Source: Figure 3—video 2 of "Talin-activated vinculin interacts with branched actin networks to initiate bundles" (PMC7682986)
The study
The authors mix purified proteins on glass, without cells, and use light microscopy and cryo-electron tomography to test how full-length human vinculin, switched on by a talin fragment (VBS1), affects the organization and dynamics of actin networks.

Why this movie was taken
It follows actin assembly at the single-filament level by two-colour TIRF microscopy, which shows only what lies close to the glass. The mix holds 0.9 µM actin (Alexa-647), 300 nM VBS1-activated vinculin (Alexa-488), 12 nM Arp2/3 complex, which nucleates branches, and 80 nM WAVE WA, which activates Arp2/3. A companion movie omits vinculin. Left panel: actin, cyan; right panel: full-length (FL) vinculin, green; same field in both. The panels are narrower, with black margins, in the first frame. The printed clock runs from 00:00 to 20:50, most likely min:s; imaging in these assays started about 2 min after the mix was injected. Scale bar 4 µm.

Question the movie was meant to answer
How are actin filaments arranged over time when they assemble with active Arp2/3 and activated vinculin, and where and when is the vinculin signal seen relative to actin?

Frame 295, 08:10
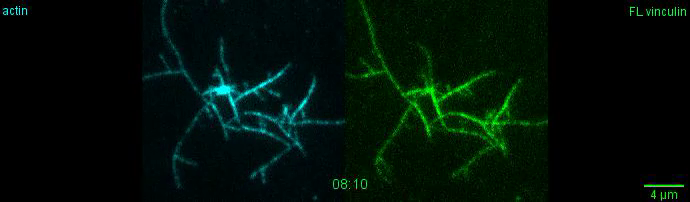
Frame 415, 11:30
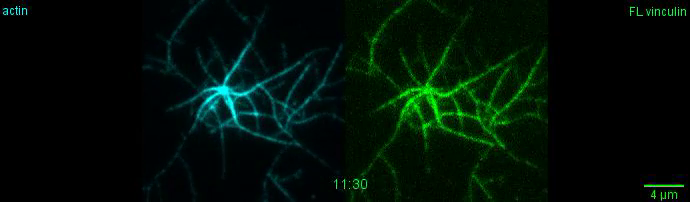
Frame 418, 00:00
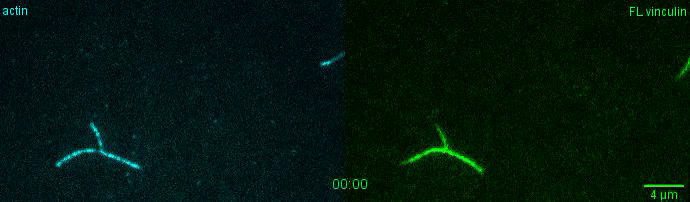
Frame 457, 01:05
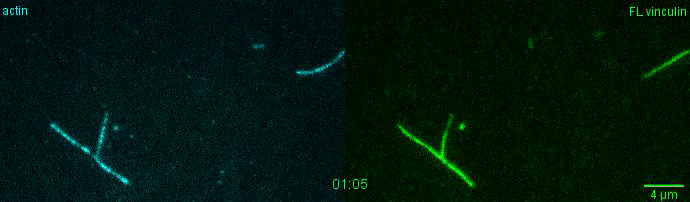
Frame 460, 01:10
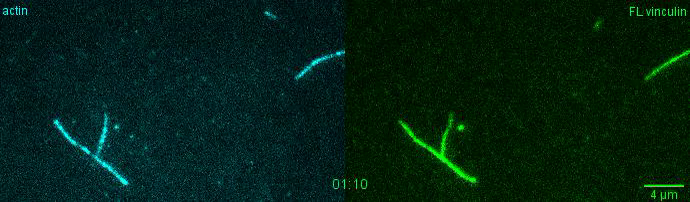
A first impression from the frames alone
Vinculin is low relative to actin at the young node and may catch up as the node becomes a star. Seen: at 07:25–08:20 the node is by far the brightest actin structure, yet vinculin there is only about as strong as on the neighbouring thickened segments. By 09:15–11:30 the node is also among the strongest vinculin sites. This qualifies the notes' statement that vinculin marks the node strongly throughout. Inference: freshly branched actin may be poorly occupied at first, because of slow binding, ADP-Pi actin, or Arp2/3 and short splayed branches excluding vinculin. Tapering bundles become prominent over the same period. The relative timing of vinculin loading and bundling is suggestive only, because actin display saturation and frame-by-frame scaling affect the ratio.

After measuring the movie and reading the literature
Vinculin is sparse on freshly grown actin
In this one movie the adhesion protein vinculin is sparse, relative to actin, at one young dense node and near the growing tips of 34 of 36 tracked filament ends; whether the node later catches up is not shown, and the cause is untested.

Against first. Catch-up at the node is not shown. The control for tips is imperfect: 10 of 17 ends scored as not growing also have somewhat less vinculin per actin at the tip. No other movie repeats the tip pattern, and the cause cannot be tested with these data.

The first reader saw a dense knot of branched actin that looked poor in vinculin at first and richer later. The deficit is there: in this one node the displayed vinculin/actin ratio is 0.68-0.80 at frames 249-297, against 1.37-1.93 on the old mother leg. Clipped actin makes the true ratio lower. Later, the displayed ratio rises slightly, but so does that of single filaments, and clipping spreads; relative to single filaments the node goes from 0.83 to 0.61-0.72. Display rescaling is enough to give the look of a catch-up. A bright spot in the second field mostly shows no lasting deficit, while a later young one does.

The more useful result is at filament tips. Following ends through time, vinculin per actin is lower at the tip than on the shaft in 34 of 36 growing tracks: 12 of 12 in the first field and 22 of 24 in the second, with exceptions at 1.09 and 1.35. Where the actin signal is flat along the end it is 19 of 19, with a median near 0.6. Flat actin excludes crowding, actin bleaching and most tilt for those ends; simulated blur and channel delay do not reproduce it. Tracks can repeat a filament, so these are not 36 independent filaments. Two checked ends that look pointed lack a comparable drop, but the wider control is mixed, so a free-end effect remains possible.

The reading I favour is that young actin is under-loaded and the node is a pile of young actin. On the only well-fitted arm, recovery takes about 30 s of growth (20-75 s). That is faster than phosphate release (half-time 102 s), which favours slow binding without proving it. Density probably adds to the node deficit, as Fig 2D suggests. Fig3-video3 speaks against a short delay: its new growth looks dark for minutes.

The paper states no detectable lag and derives a fast on-rate. Its Fig 3A and Fig 3-supp 2A show, by eye, fainter vinculin on young branches or tips, without remark. MISP is a known bundler that favours old actin. What is left as new is the vinculin gradient in this file, measured on compressed, rescaled video.

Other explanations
1. Density-dependent occupancy. For: Fig 2D; fig2-video3 first frame 0.98 in dim to 0.56-0.62 in dense actin. Against as sole cause: 19 of 19 flat-actin growing tips. Likely contributes at the node (50%).
2. Display clipping and rescaling. Sufficient for the apparent node catch-up; clipping acts against the early deficit.
3. Free-end effect (motion, lift, free-end geometry) independent of growth. For: 10 of 17 non-growing tracks below 1. Against: two individually checked ends; growing medians 0.59/0.76 against 0.86 and 0.95 for non-growing in the uncorrected field groups. About 25%.
4. Out-of-plane actin with a deeper far-red field. Not excluded for the node. For tips, my estimate is that tilt alone would cut actin to about a quarter; it is flat in 19 growing tracks.
5. Blur or channel delay. Simulated blur gives ratios of 1.0 or more; a 1-px lag changes only the first 0.3 um.
6. ADP over ADP-Pi preference. Pi release has a half-time of 102 s, which at this growth rate would give about 35 px, longer than the 5-18 px of the best arm; three loose fits cannot exclude it. About 15%.
7. Arp2/3 exclusion. No labelled Arp2/3; Fig 3B reports no effect of Arp2/3 on pooled V/A. About 10%.
8. Older parts more often doubled into bundles. Possible in field 2 where actin rises inward; not for flat-actin tracks.

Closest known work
Nearest opened: PMC11101845 (MISP, passages read): another actin bundler prefers ADP- over ADP-Pi actin and binds near pointed ends of growing filaments. Same: old actin favoured over new. Differs: different protein, nucleotide state tested directly. PMC7682986 (source, passages and figures opened): same material, density effect reported, no lag claimed. PMC3181223 (passages read): Pi release half-time 102 s; no vinculin. PMC11532549 (passages read): talin-vinculin nucleation and capping; no occupancy profile behind a growing tip in what I read. PMC11568829: search result only, not opened. Left as new: the measured vinculin deficit behind growing ends in this movie, at odds with the no-lag statement.

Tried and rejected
Node catch-up: lost after normalising to single filaments. Statement that non-growing ends never show the drop: withdrawn, since 10 of 17 tracks dip below 1. Pixelwise vinculin-actin curves: sub-linear but affected by motion between channels. Fixed-box references: unstable once filaments left. Blur and lag simulation: does not reproduce the gradient. Exponential fits: 1 of 4 well constrained. Field-2 bright spots: NW2 peak V/A 0.69 rising to 0.8-1.1 at frames 561-729, i.e. mostly no lasting deficit; a later spot at (297,117) is 0.47-0.60 over frames 741-789. Fig3-video3 as a repeat: weak signal, and dark for minutes.

